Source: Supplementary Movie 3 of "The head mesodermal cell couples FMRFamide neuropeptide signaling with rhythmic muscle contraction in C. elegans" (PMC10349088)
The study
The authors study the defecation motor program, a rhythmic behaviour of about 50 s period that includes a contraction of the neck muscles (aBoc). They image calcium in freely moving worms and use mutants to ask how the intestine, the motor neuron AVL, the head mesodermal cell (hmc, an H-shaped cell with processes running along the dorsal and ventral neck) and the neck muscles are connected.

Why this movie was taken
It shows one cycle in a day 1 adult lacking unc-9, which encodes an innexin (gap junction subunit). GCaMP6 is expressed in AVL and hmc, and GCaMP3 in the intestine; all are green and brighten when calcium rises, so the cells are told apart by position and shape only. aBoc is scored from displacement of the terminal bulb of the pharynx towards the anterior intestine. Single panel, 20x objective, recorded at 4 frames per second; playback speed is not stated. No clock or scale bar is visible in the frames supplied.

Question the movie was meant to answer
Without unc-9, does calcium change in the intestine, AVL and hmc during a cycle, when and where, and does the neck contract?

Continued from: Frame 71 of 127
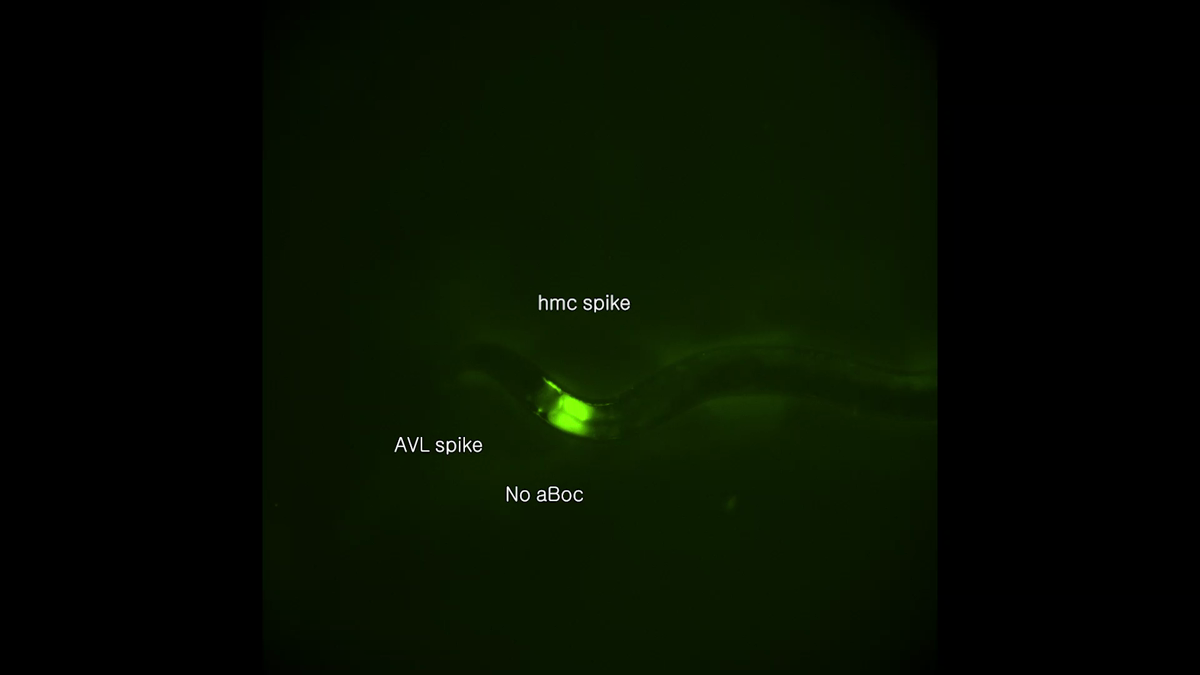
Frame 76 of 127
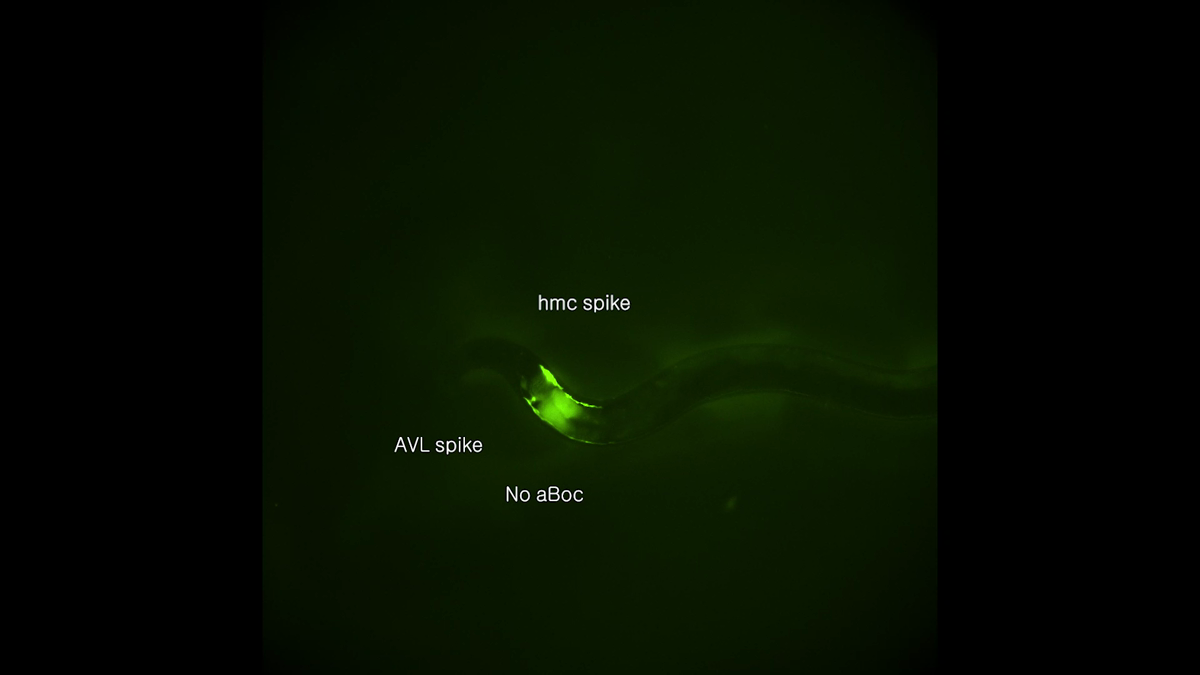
The hmc is now in full calcium discharge without UNC-9, yet the neck does not visibly shorten. Its body beside the bulb brightens and fills out, and its process past the gut becomes a nearly continuous bright line. Along the opposite side, scattered bright stretches join into another long line, completing the expected H-like dorsal and ventral pattern, though AVL's axon may run within the ventral one. The round spot ahead of that line also brightens, to about three times its earlier contrast by the end. Its place, ventral and slightly ahead of hmc, suits the AVL cell body, so this is probably the AVL spike. It becomes visible about one image after hmc, but at four images per second and with focus changing this does not show that hmc leads.

The anterior gut pair dims and its seam blurs, so calcium is probably falling there. The curved, fainter band ahead of the gut is probably hmc wrapping the back of the pharynx, so the bulb itself is still not outlined. The hmc keeps its distance from the gut; the ventral spot draws slightly closer as the neck bends.

This strengthens the case for a block after hmc activation. UNC-9 may normally couple hmc to neck muscle, but muscle calcium is not reported, so a contractile defect remains possible.

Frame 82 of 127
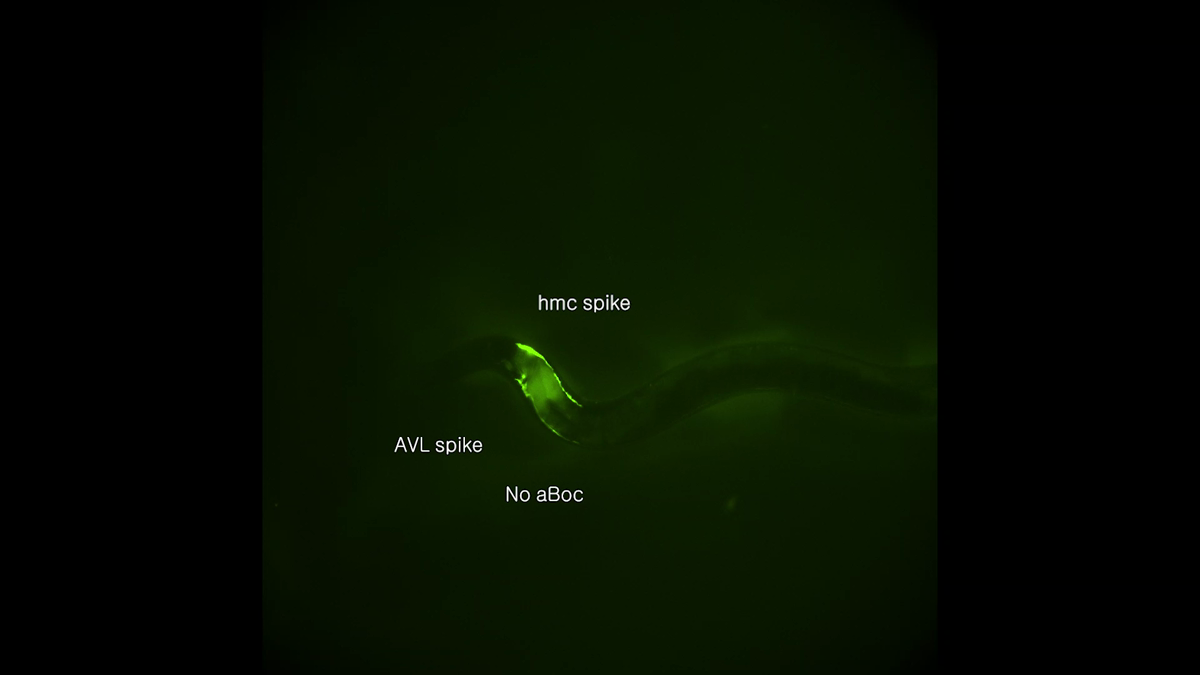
The hmc stays at high calcium while the intestine recovers, so its discharge outlasts the gut peak that presumably triggered it, and still no contraction follows. GCaMP6 remains bright along the hmc body and both long lines, whereas GCaMP3 in the anterior gut pair falls smoothly, losing about a third of its level in this interval. A steady fall in the gut beside a steady hmc fits calcium being cleared from the gut, and makes a general focus change an unlikely cause. The hmc body looks longer at the end, probably because the neck turns.

At the front of the presumed ventral line, bright spots and short branches become clearer and are probably hmc branches. The separate rounder spot ahead of them, probably AVL, has dimmed a little but stays above its resting level.

The neck and anterior gut advance headward, fastest at the end, with the hmc body moving along and no visible compression ahead of the gut. The neck also bends, so body-wall muscle there can probably still shorten. This makes a general contractile failure less likely and favours lost hmc-to-muscle coupling, though the movie does not test that junction directly.

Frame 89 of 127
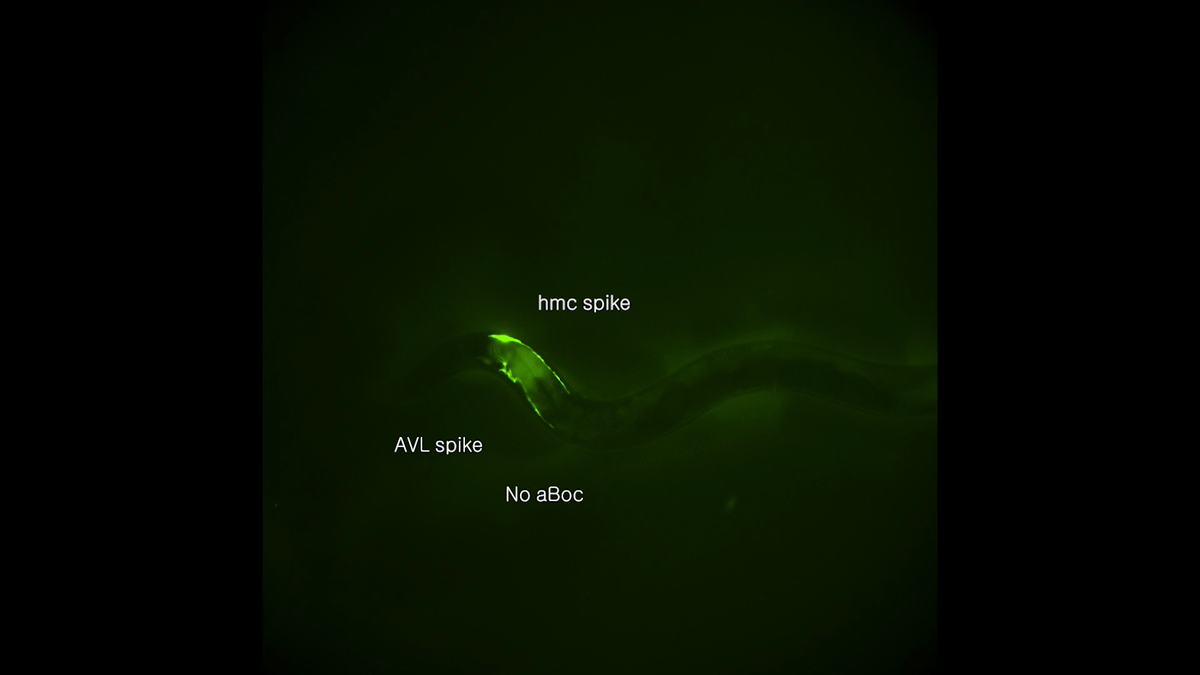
The hmc holds its calcium high while the anterior intestine keeps recovering, and the neck muscles still give no visible aBoc. GCaMP6 stays bright in the hmc body and along both long lines, probably near saturation in the body, so a slow decline there could be hidden. Part of this persistence may also be the sensor's own slow decay. In the gut pair GCaMP3 keeps fading, gradually and evenly enough to bring back the lumen seam, and is now close to its level before the wave, which supports calcium being cleared.

The worm glides headward smoothly and bends its neck. The line on the outer side of the bend looks longer and the presumed ventral one shorter, as steering would produce, although fading tips could alter both lengths. Contraction of the whole neck should shorten both sides and close the gap ahead of the gut, and neither is seen. A long-lasting hmc signal makes a merely brief or weak hmc response a poorer explanation for the missing contraction.

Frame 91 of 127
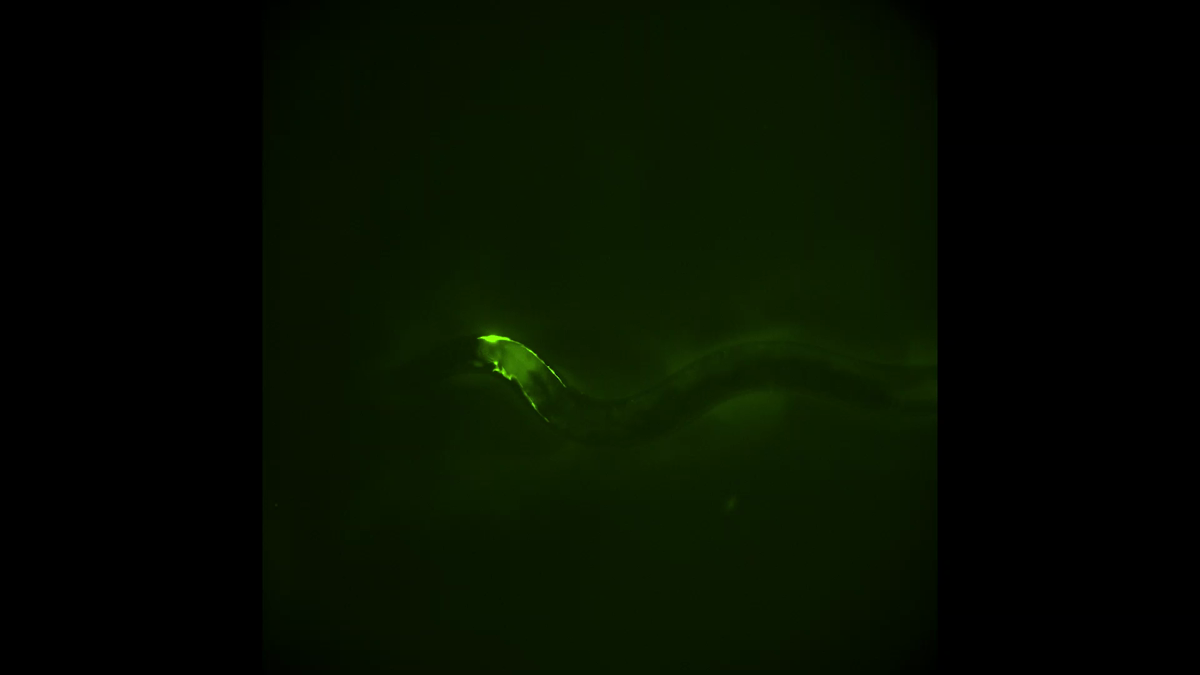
The system has barely changed over this short interval: hmc stays in its calcium plateau and the neck muscles remain unresponsive. GCaMP6 is still bright in the hmc body and along both long lines, while GCaMP3 in the anterior gut pair has come back to about the level it had before the wave, so the intestine has essentially recovered first. The authors' "AVL spike", "hmc spike" and "No aBoc" captions disappear here, but the cells do not go quiet with them, so the end of the labels should not be read as the end of the discharge. Parts of the presumed ventral line look slightly fainter, which is too small a difference to call recovery.

The head and anterior gut creep headward, and the hmc body and the branched spots opposite it travel with the gut at the same spacing. That is locomotion, not a late aBoc, so even a long hmc signal has not yet recruited the neck muscles in this unc-9 animal.

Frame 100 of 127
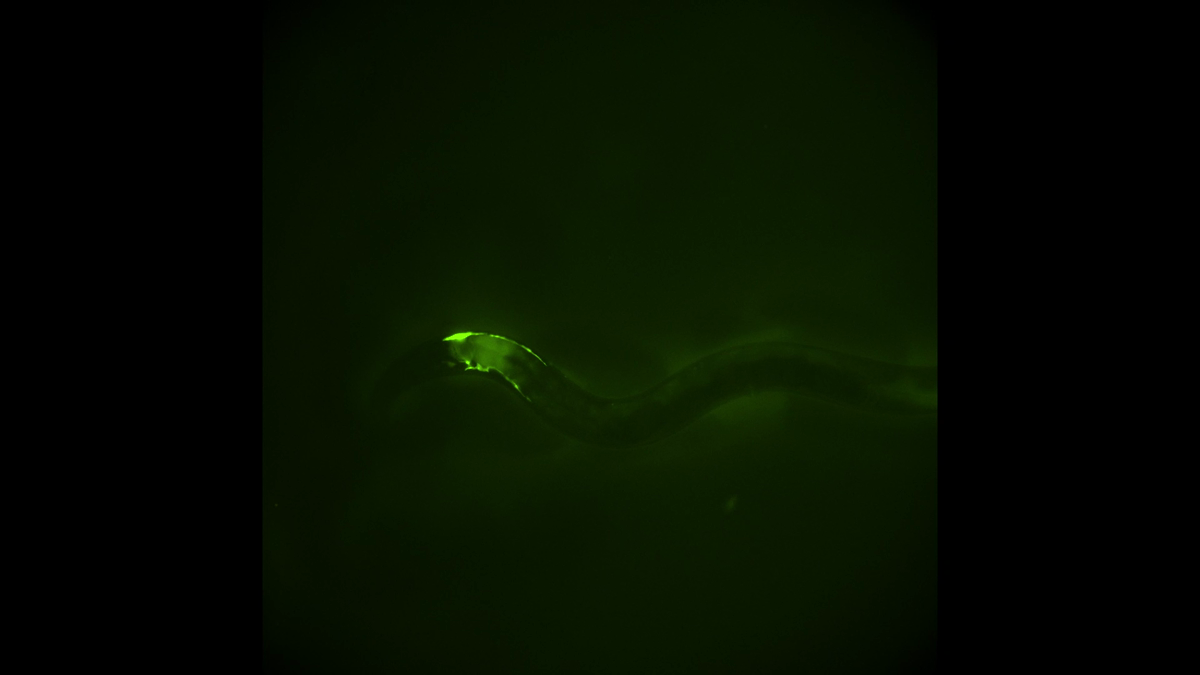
The hmc stays active as the worm crawls forward, and its discharge still produces no visible aBoc. GCaMP6 remains bright in the hmc body and along both long lines; the body looks longer and flatter against the body wall, probably because the neck curves and turns rather than because calcium spreads.

GCaMP3 in the anterior gut pair levels off at, or slightly below, the brightness it had before the wave. The remaining glow is therefore this strongly expressing cell group at rest rather than calcium still waiting to be cleared, and there is no second wave.

The anterior body advances headward at a fairly even pace, while the bend takes up more of the gut region. This fits a locomotor wave travelling tailward along body-wall muscle. The hmc body and the branched spots opposite it move with the gut, without the abrupt tailward displacement expected of aBoc. The muscles' continued use in crawling adds to the case against general paralysis, but still cannot show which connection needs UNC-9.

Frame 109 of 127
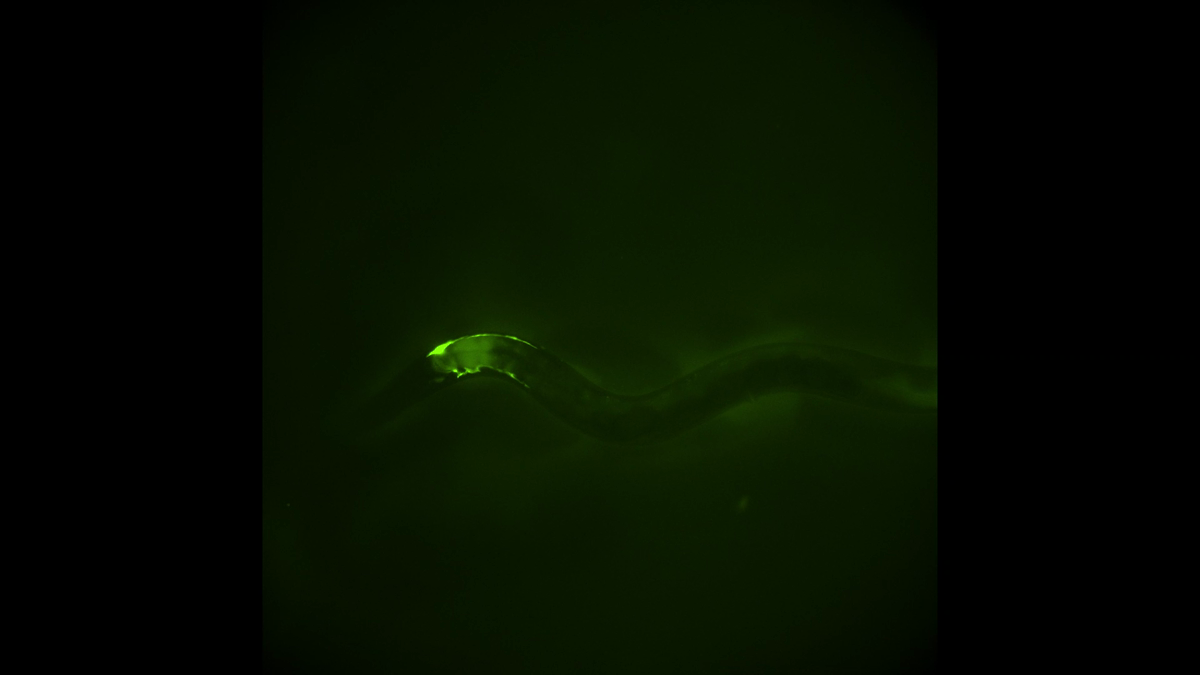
The hmc remains discharged and the neck still shows no aBoc. GCaMP6 along both long lines looks a little fainter and less beaded, mostly toward their tailward ends, while the cell body stays near saturation. Thin processes should clear calcium faster than the thick cell body, because they have more membrane for their volume, but the dimming is slight and a change of focus as the neck turns could produce it, so I would not call it recovery. The small separate spot ahead of the presumed ventral line, probably the AVL cell body, shows no new rise.

The anterior gut pair holds its resting GCaMP3 level, so no second intestinal wave is visible.

The worm keeps creeping headward, and the crest of the bend passes tailward over the gut as the head extends. The hmc body and gut advance together throughout, so steering and crawling explain the movement. A late contraction driven by the long hmc signal remains absent, in keeping with a block downstream of hmc.

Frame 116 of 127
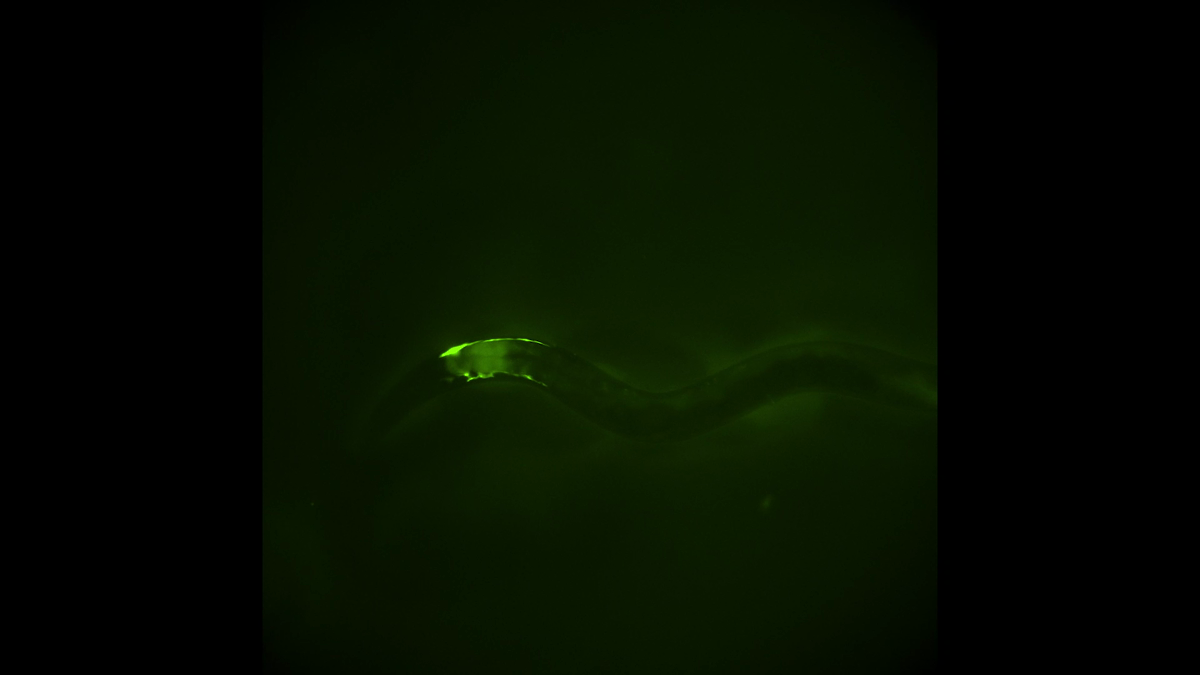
The hmc remains discharged and the neck still gives no aBoc, so hmc activity and contraction stay uncoupled late in this cycle. GCaMP6 holds its brightness in the hmc body and along both long lines. The presumed ventral line looks more continuous again, so the slight dimming of the thin processes was probably a focus effect. The anterior gut pair stays at its resting GCaMP3 level with the lumen seam faintly visible, so gut calcium has recovered and has not risen again.

The anterior body jumps tailward in two small steps, but a fixed speck on the substrate jumps the same way, so the stage moved. Relative to that speck, the worm creeps headward, and the bend crest passes tailward along the gut, as in forward crawling. The hmc body keeps its spacing from the gut, so nothing here resembles a neck contraction.

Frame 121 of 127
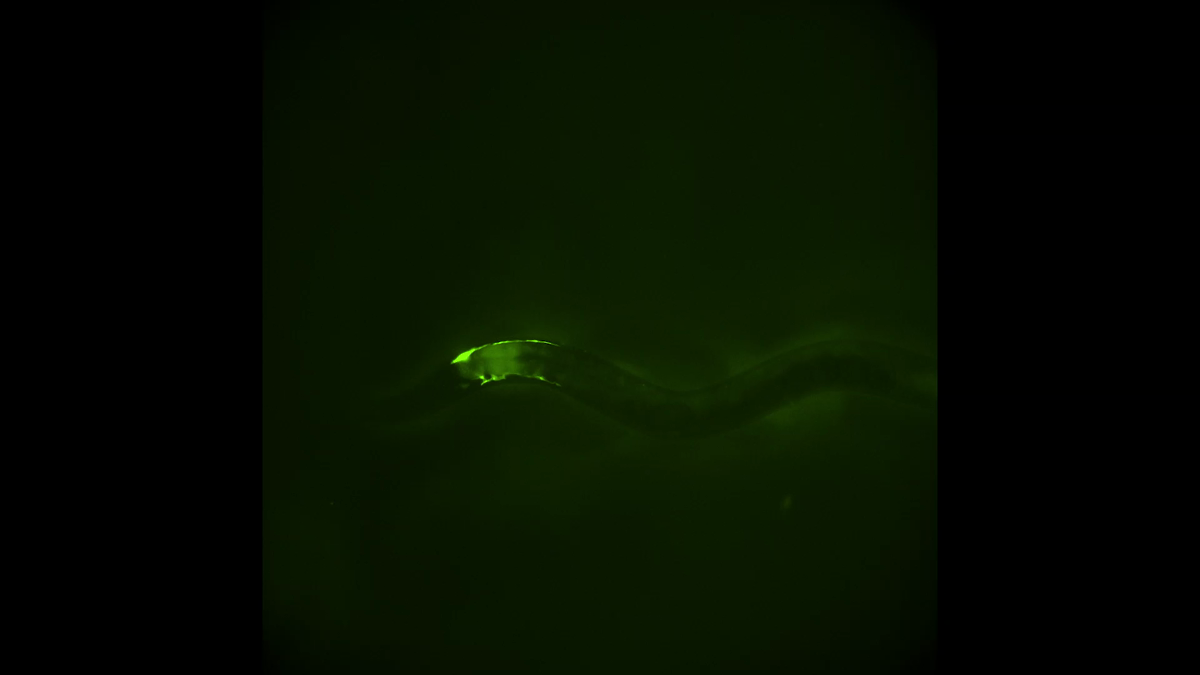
The hmc stays at high calcium and the neck still gives no aBoc, so the state from the last note simply continues. GCaMP6 remains bright in the hmc body and along both long lines. The front of the presumed ventral line now resolves into a fork and a small ring around a dark gap, probably because sharper focus shows hmc branches, or AVL's axon beside them, rather than because new calcium arrives. The small separate spot ahead of it, probably the AVL cell body, stays faint, so I see no second AVL spike.

The anterior gut pair holds its resting level, so no new pacemaker wave has begun, as expected this early in a cycle of about 50 s.

The stage shifts again, and measured against the fixed substrate speck the worm creeps headward while its head unbends. The hmc body keeps its spacing from the gut, so body-wall muscle is steering and crawling without the neck shortening.

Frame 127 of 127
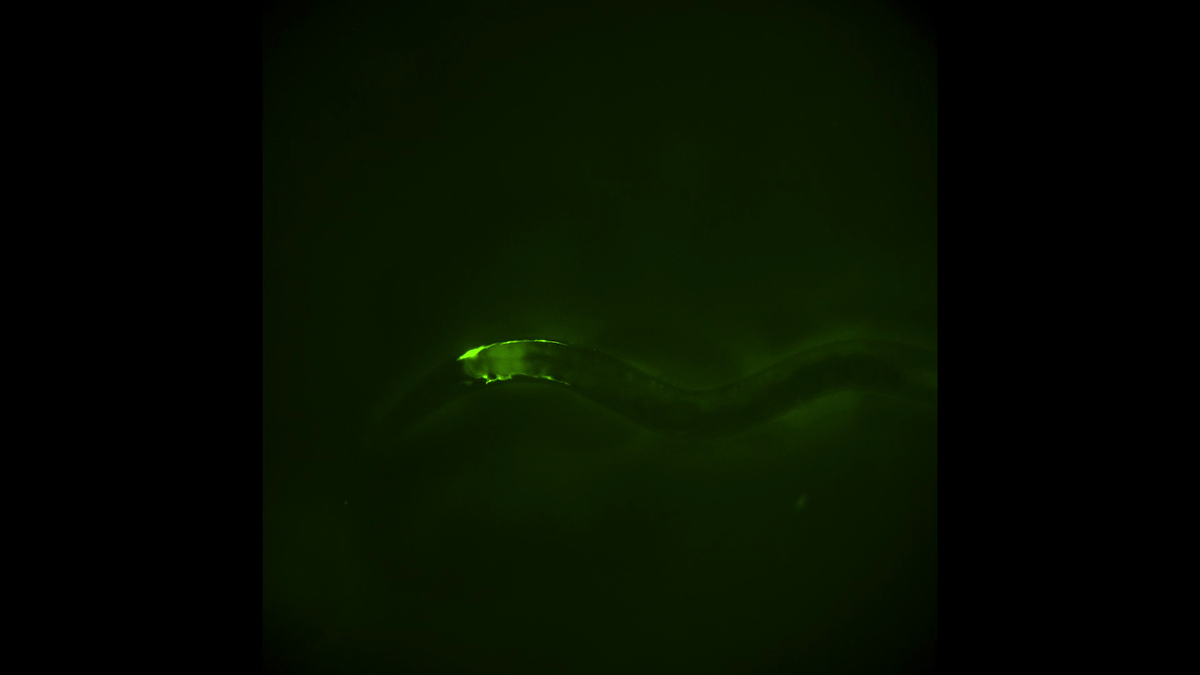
The hmc is still discharged as the movie ends, so the recording closes before its recovery and without a visible aBoc. GCaMP6 stays bright in the hmc body and along both long lines, while the anterior gut pair remains at its resting GCaMP3 level, with no new wave. The hmc body looks slightly fuller, but the neck is turning and the signal is near saturation, so I would not call this a further rise. The spot that is probably AVL is still a little brighter than at rest.

The head curls toward the presumed ventral side. Measured against the substrate specks, the hmc and gut creep headward together, which is crawling rather than neck shortening.

In this animal, then, intestinal and hmc calcium rise without UNC-9, and AVL does too by the authors' caption and by its probable cell body, although I could not order its spike against hmc's. The neck's silence fits UNC-9 coupling hmc to neck muscle, but UNC-9 also couples body-wall muscle cells to each other (PMC3793928). Muscle calcium and rescue of UNC-9 in each cell would separate these.

